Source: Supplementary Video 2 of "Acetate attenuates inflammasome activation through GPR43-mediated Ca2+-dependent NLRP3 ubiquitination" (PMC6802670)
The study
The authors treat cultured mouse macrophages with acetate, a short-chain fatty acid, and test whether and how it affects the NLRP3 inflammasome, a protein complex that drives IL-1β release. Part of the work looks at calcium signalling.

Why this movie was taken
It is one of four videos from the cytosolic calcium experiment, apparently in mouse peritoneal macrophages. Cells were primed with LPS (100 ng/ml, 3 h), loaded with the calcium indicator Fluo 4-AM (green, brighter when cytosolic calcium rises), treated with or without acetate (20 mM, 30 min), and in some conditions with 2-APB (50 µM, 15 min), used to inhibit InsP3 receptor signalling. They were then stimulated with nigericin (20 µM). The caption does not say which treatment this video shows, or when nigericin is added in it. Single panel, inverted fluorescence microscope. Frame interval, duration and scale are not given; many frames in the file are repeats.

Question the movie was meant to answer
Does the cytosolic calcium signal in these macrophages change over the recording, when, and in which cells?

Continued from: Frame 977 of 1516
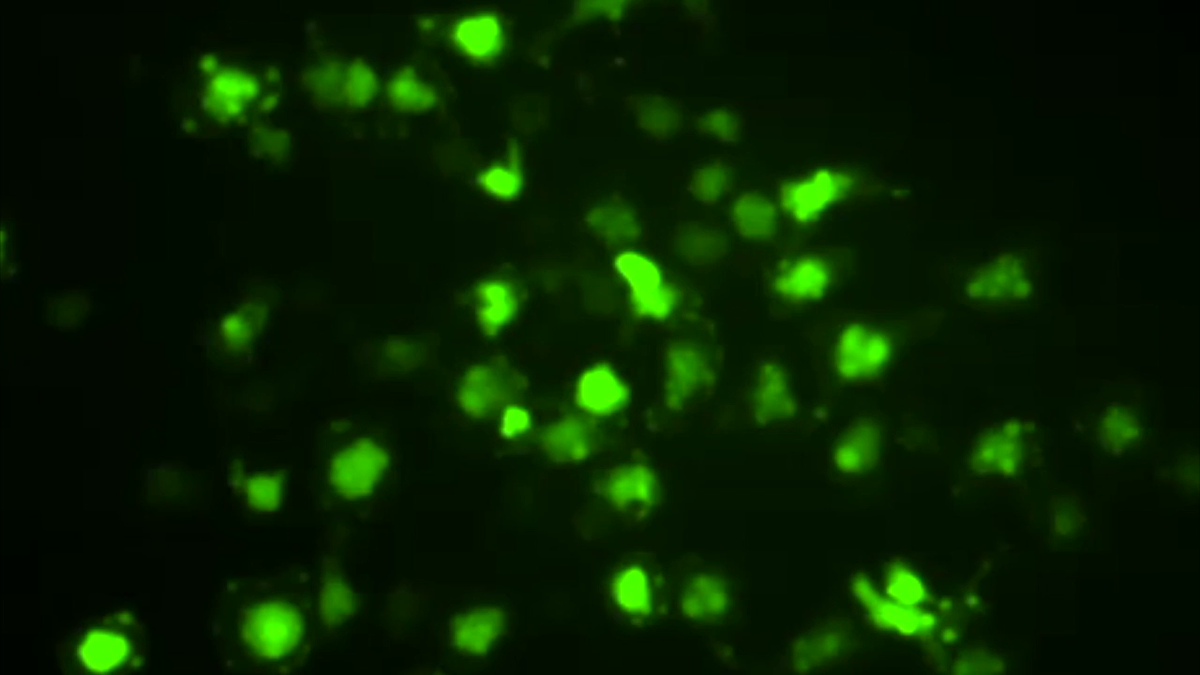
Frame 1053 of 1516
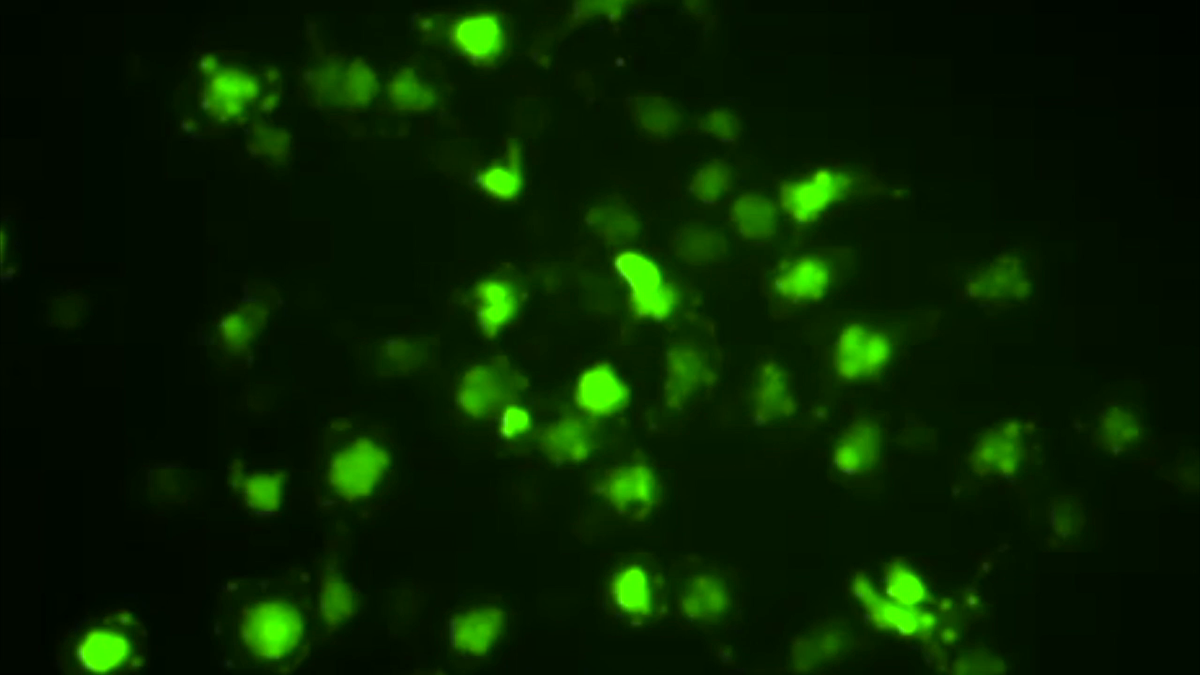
The macrophages continue the same slow, cell-by-cell loss of Fluo-4 signal, and no new cells join the calcium rise. Both cells of the upper-left pair sink, the brighter one still ahead of its partner, and the small lobed cell just to their right now loses more than a quarter. The knobbly cell toward the right edge dims further with its beads still in place. The upper-middle cell and the small angular cell at the upper right also keep fading, and a few scalloped central cells weaken. The decline is smooth, without a sudden drop or rebound, so neither bursting nor calcium oscillation is evident.

The knobbly cell fades evenly across its body and beads, as expected if they share one cytosol that is losing either calcium or dye. Its blebs neither grow nor retract, so the cortex has probably settled into a lasting deformed state. Nearby lobed cells stay bright, which makes bleaching alone an unlikely cause of the larger losses, although near-saturated cells could conceal some decline.

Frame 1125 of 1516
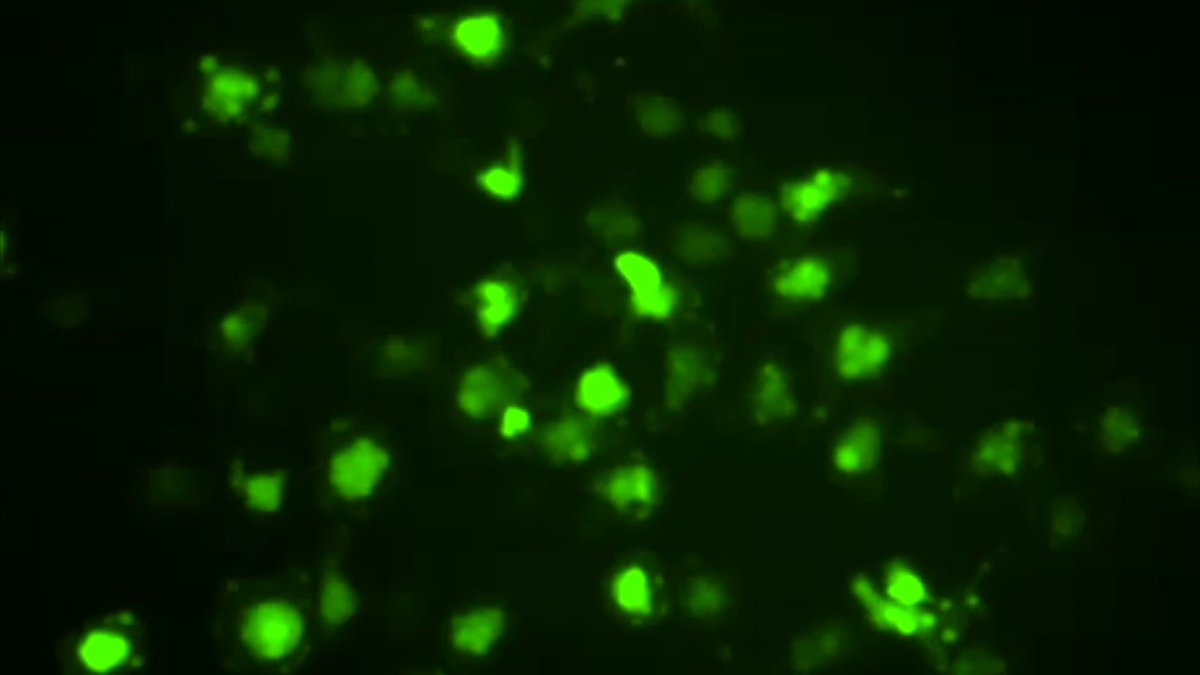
The macrophages keep leaving the calcium plateau one at a time, and the clearest new loss is in a lobed cell low in the group, beside a bright companion. This cell fades steadily from moderate to weak while its companion stays bright, though near saturation. Its lobes and thin margin disappear first and a small central glow remains, as expected if the whole cytosol is losing calcium or dye and only the thickest part stays visible, so the cell need not have shrunk.

The knobbly cell toward the right edge also sinks further. It keeps its overall footprint, but its beads are now hard to make out, probably from lost contrast rather than retraction. The small lobed cell in the upper left, just right of a touching pair, dims too. None of these cells rebounds or collapses suddenly.

Most other cells barely change in signal or shape. Such unequal, independently timed losses still favour cell-by-cell calcium clearance or dye escape over uniform bleaching.

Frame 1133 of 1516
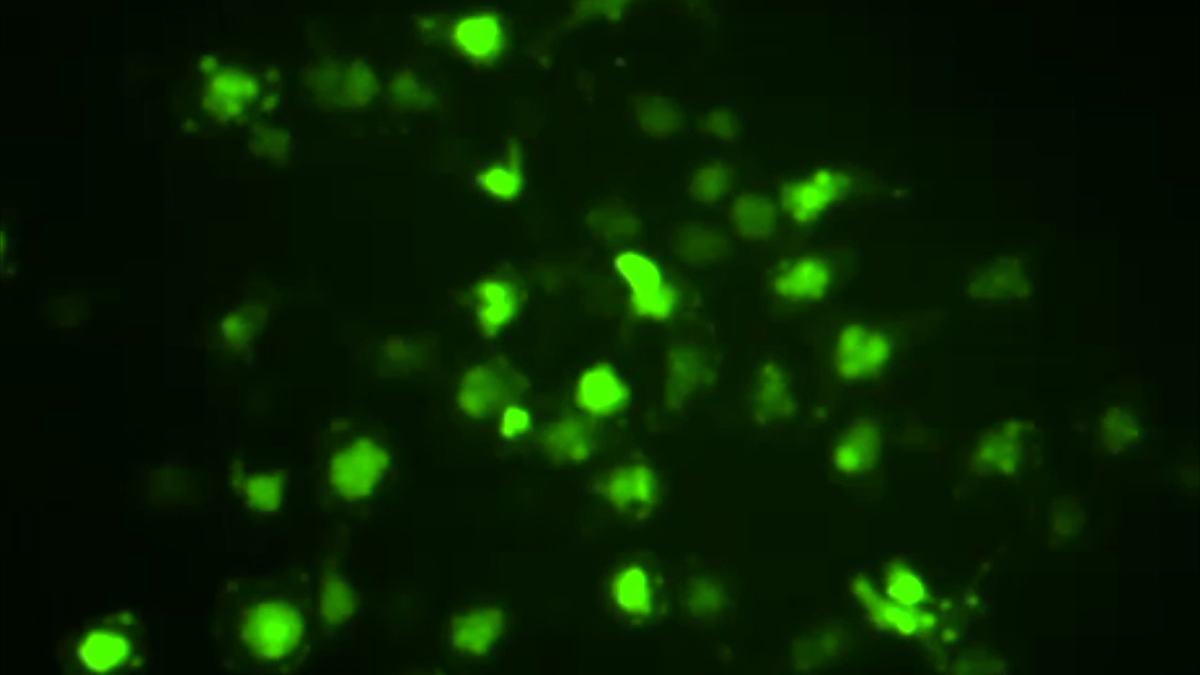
The macrophages do not visibly change over this short interval: faded cells stay faint, bright cells stay bright, and blebs and lobes keep their form. Because many frames are repeats, this may cover almost no real time, so it does not show that the slow signal loss has stopped. It does show that no cell abruptly empties its dye or fires a fast calcium transient here.

The population therefore remains split. Some cells, such as the round central cell, still hold a strong Fluo-4 signal, which probably means raised calcium in a cell that retains its dye, while neighbours only a cell's width away have become dim. The scalloped cell below the central group keeps a small dark gap near its lower edge, possibly a dye-excluding vacuole or a space between a bleb and the cell body; this view cannot tell which.

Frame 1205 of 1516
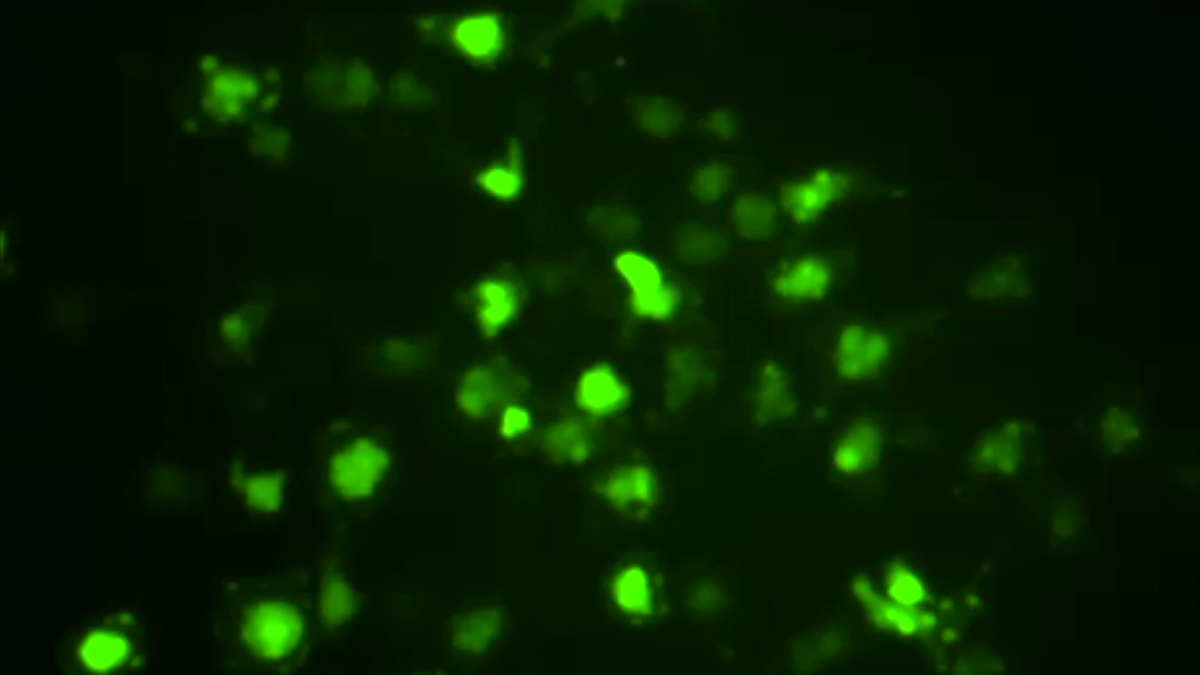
The macrophages' slow loss of Fluo-4 signal now reaches cells that had stayed on the plateau. The lobed cell right of centre slides from bright to moderate, and the isolated angular cell at the lower edge, left of centre, loses more than a third of its signal. The large elongated cell at the upper right also comes off its near-saturated level, by about 15%, and lobes show through it. All decline gradually and keep their footprints, so each is probably clearing calcium or leaking dye without bursting. The small lobed cell in the upper left and the knobbly cell toward the right edge, already fading, sink further.

The lobes of the right-of-centre cell stand out more clearly as it dims, probably because falling signal uncovers clefts that near-saturation had masked, not because new blebs form. The elongated cell supports the caution that the brightest cells can hide losses: the round central cell still looks steady, but may not be. The dim cells above the lobed cell change little, so uniform bleaching still fits poorly. No cell rebounds or starts a new calcium rise.

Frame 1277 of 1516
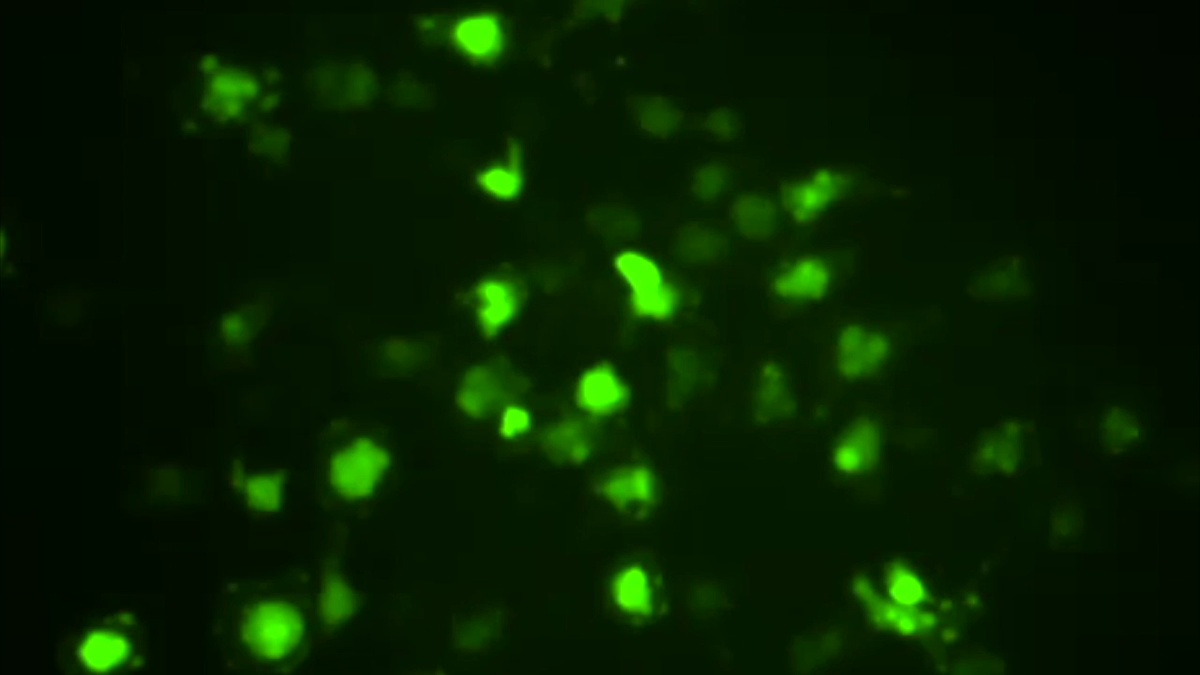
The macrophages keep losing Fluo-4 signal cell by cell, and the isolated angular cell at the lower edge, left of centre, now loses about half of what it had left and becomes faint. It fades progressively with its outline still recognisable, so calcium clearance or slow dye escape fits better than bursting. A small round cell in the upper right group also fades, while the two dim cells just below it change less. Such a difference between neighbours of similar brightness, where saturation hides nothing, is stronger evidence against uniform bleaching than comparison with the brightest cells.

The lobed cell right of centre dims by about a quarter without changing its lobes, so its surface deformation again outlasts the signal; the large elongated cell at the upper right also keeps dimming. The cell below the lobed one does not share this loss: its body and its bright, rounded end both hold their level. The bright end could be a thick bleb, a dye-holding compartment or an overlapping cell fragment. No macrophage starts a new calcium rise.

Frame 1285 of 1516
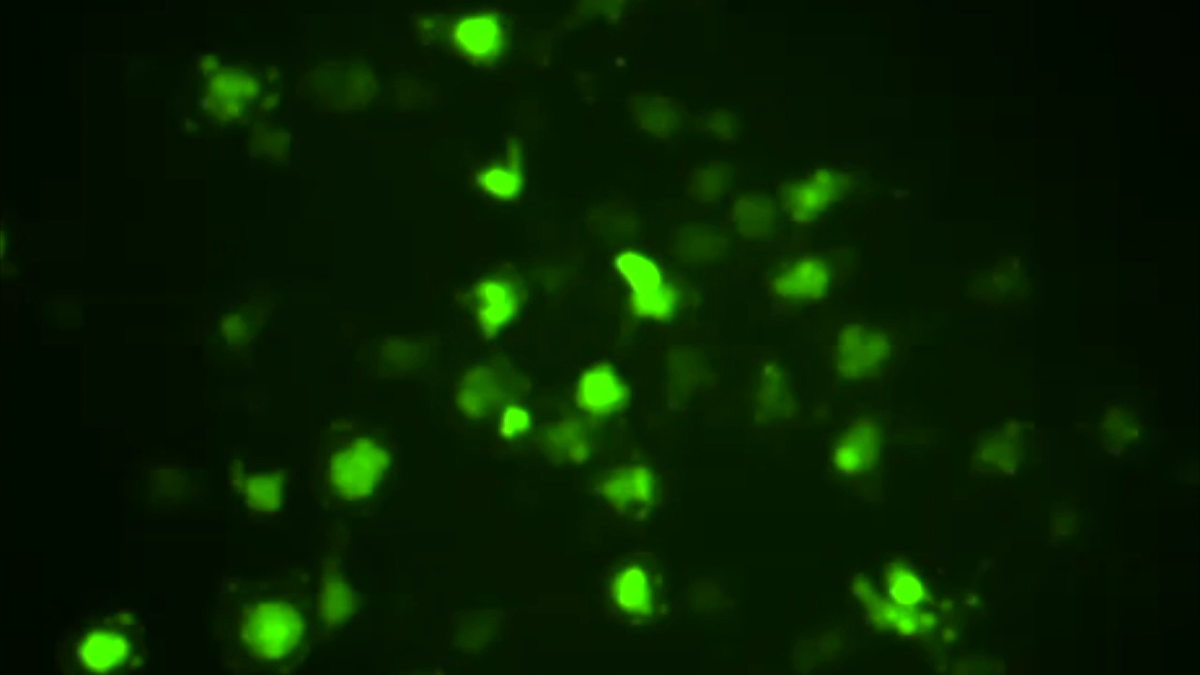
The macrophages do not visibly change over this short interval. Cells still on the calcium plateau stay bright, faded cells stay faint, and the lobes and blebs keep their form. The weakest cells, such as the small angular one at the upper right, look slightly fainter and smoother, but the difference is too small, and too likely to come from video compression, to count as further calcium clearance or dye loss. With so many repeated frames, the pause does not show that the slow decline has ended.

The bright, rounded spot at one end of the cell below the lobed right-of-centre cell keeps its place and size. A brief local calcium release would be expected to spread or fade, so a thick region, a dye-holding compartment or an overlapping fragment remains more likely, though the elapsed time may be too short to test this. No macrophage bursts or starts a new calcium rise.

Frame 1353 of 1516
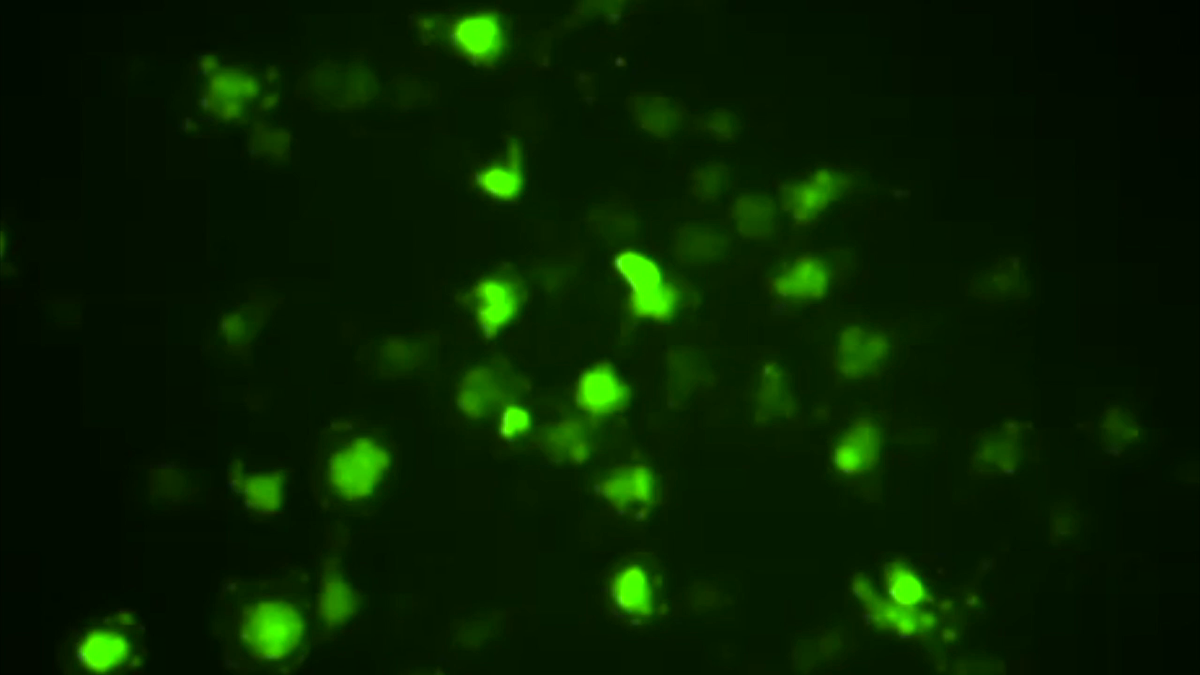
The macrophages' Fluo-4 loss continues, but only slightly, and no new cell leaves the calcium plateau. The lobed cell right of centre and the triangular cell to its lower left dim a little further, as does a faint cell low in the group, each without changing its outline. Two dim, rounded cells in the upper right group hold nearly steady while a third just above them weakens, so the remaining decline is still uneven between neighbours.

The triangular cell keeps a small bright point at its tip as its body fades. That point is probably a compartment holding dye, or a thicker bleb, because freely shared cytosolic dye should fade in both. The rounded spot in the cell below the lobed one also persists, which makes a brief local calcium release less likely still. Blebs neither grow nor retract, and no cell bursts or recovers.

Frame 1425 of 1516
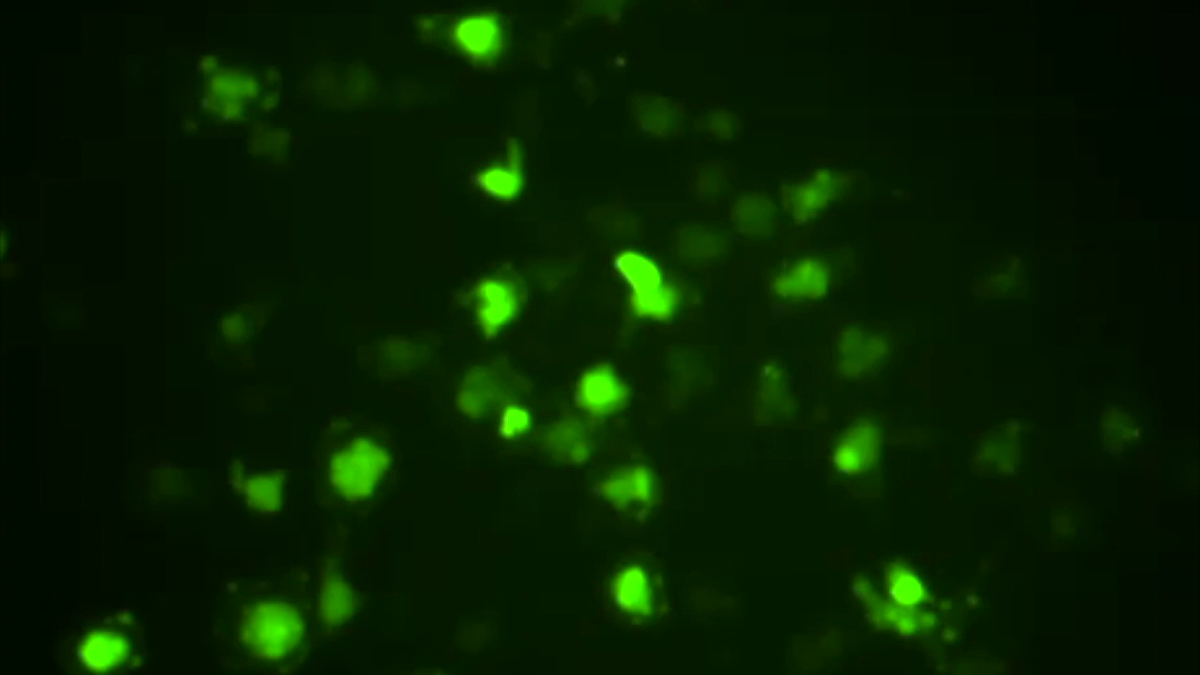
The macrophages continue their slow, uneven loss of Fluo-4 signal, and the population stays split between cells that are still bright and cells close to background. The lobed cell right of centre dims by about a quarter with its lobes unchanged, and the large elongated cell at the upper right, now only moderate, keeps fading. A faint rounded cell in the upper right group and the faint pair near the upper left edge also sink, while the two dim, rounded cells just below the former change little. The losses are gradual and none reverses, so calcium clearance or slow dye escape continues in some cells, with bleaching possibly adding to it.

The cell below the lobed one stays out of this decline: both its body and its rounded bright spot hold their signal. Its membrane probably still retains dye and its calcium stays raised, and because both parts hold, they give no sign of being separate compartments. Blebs neither spread nor retract, so the deformed cortex persists without renewed calcium signalling, and no cell visibly bursts.

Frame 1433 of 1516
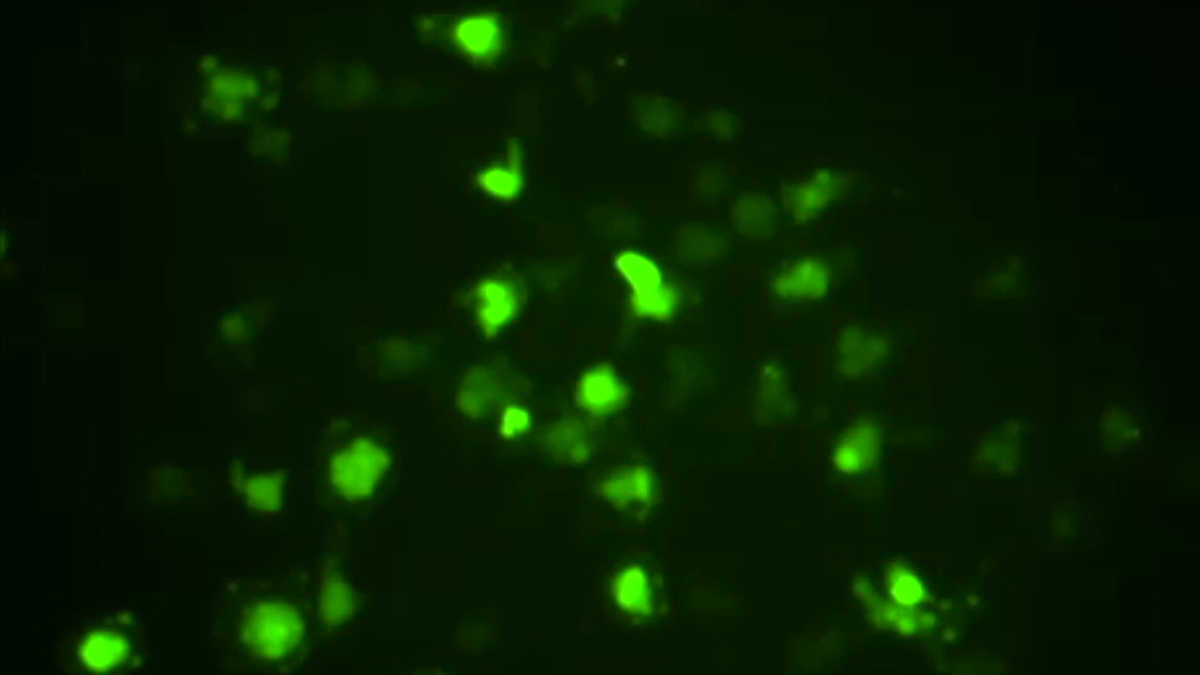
The macrophages do not visibly change over this short interval: no cell starts a new calcium rise, leaves the plateau or abruptly loses its Fluo-4, and blebs and lobes keep their form. The lobed cell right of centre and the dim cells around it hold their signal, and the rounded spot in the cell below stays bright beside its weaker body. The triangular cell's tip looks slightly softer, which is within compression flicker.

Because many frames are repeats, this stillness cannot show that calcium clearance or dye escape has stopped. It leaves the population divided as before, with some cells probably still holding raised calcium and others near background.

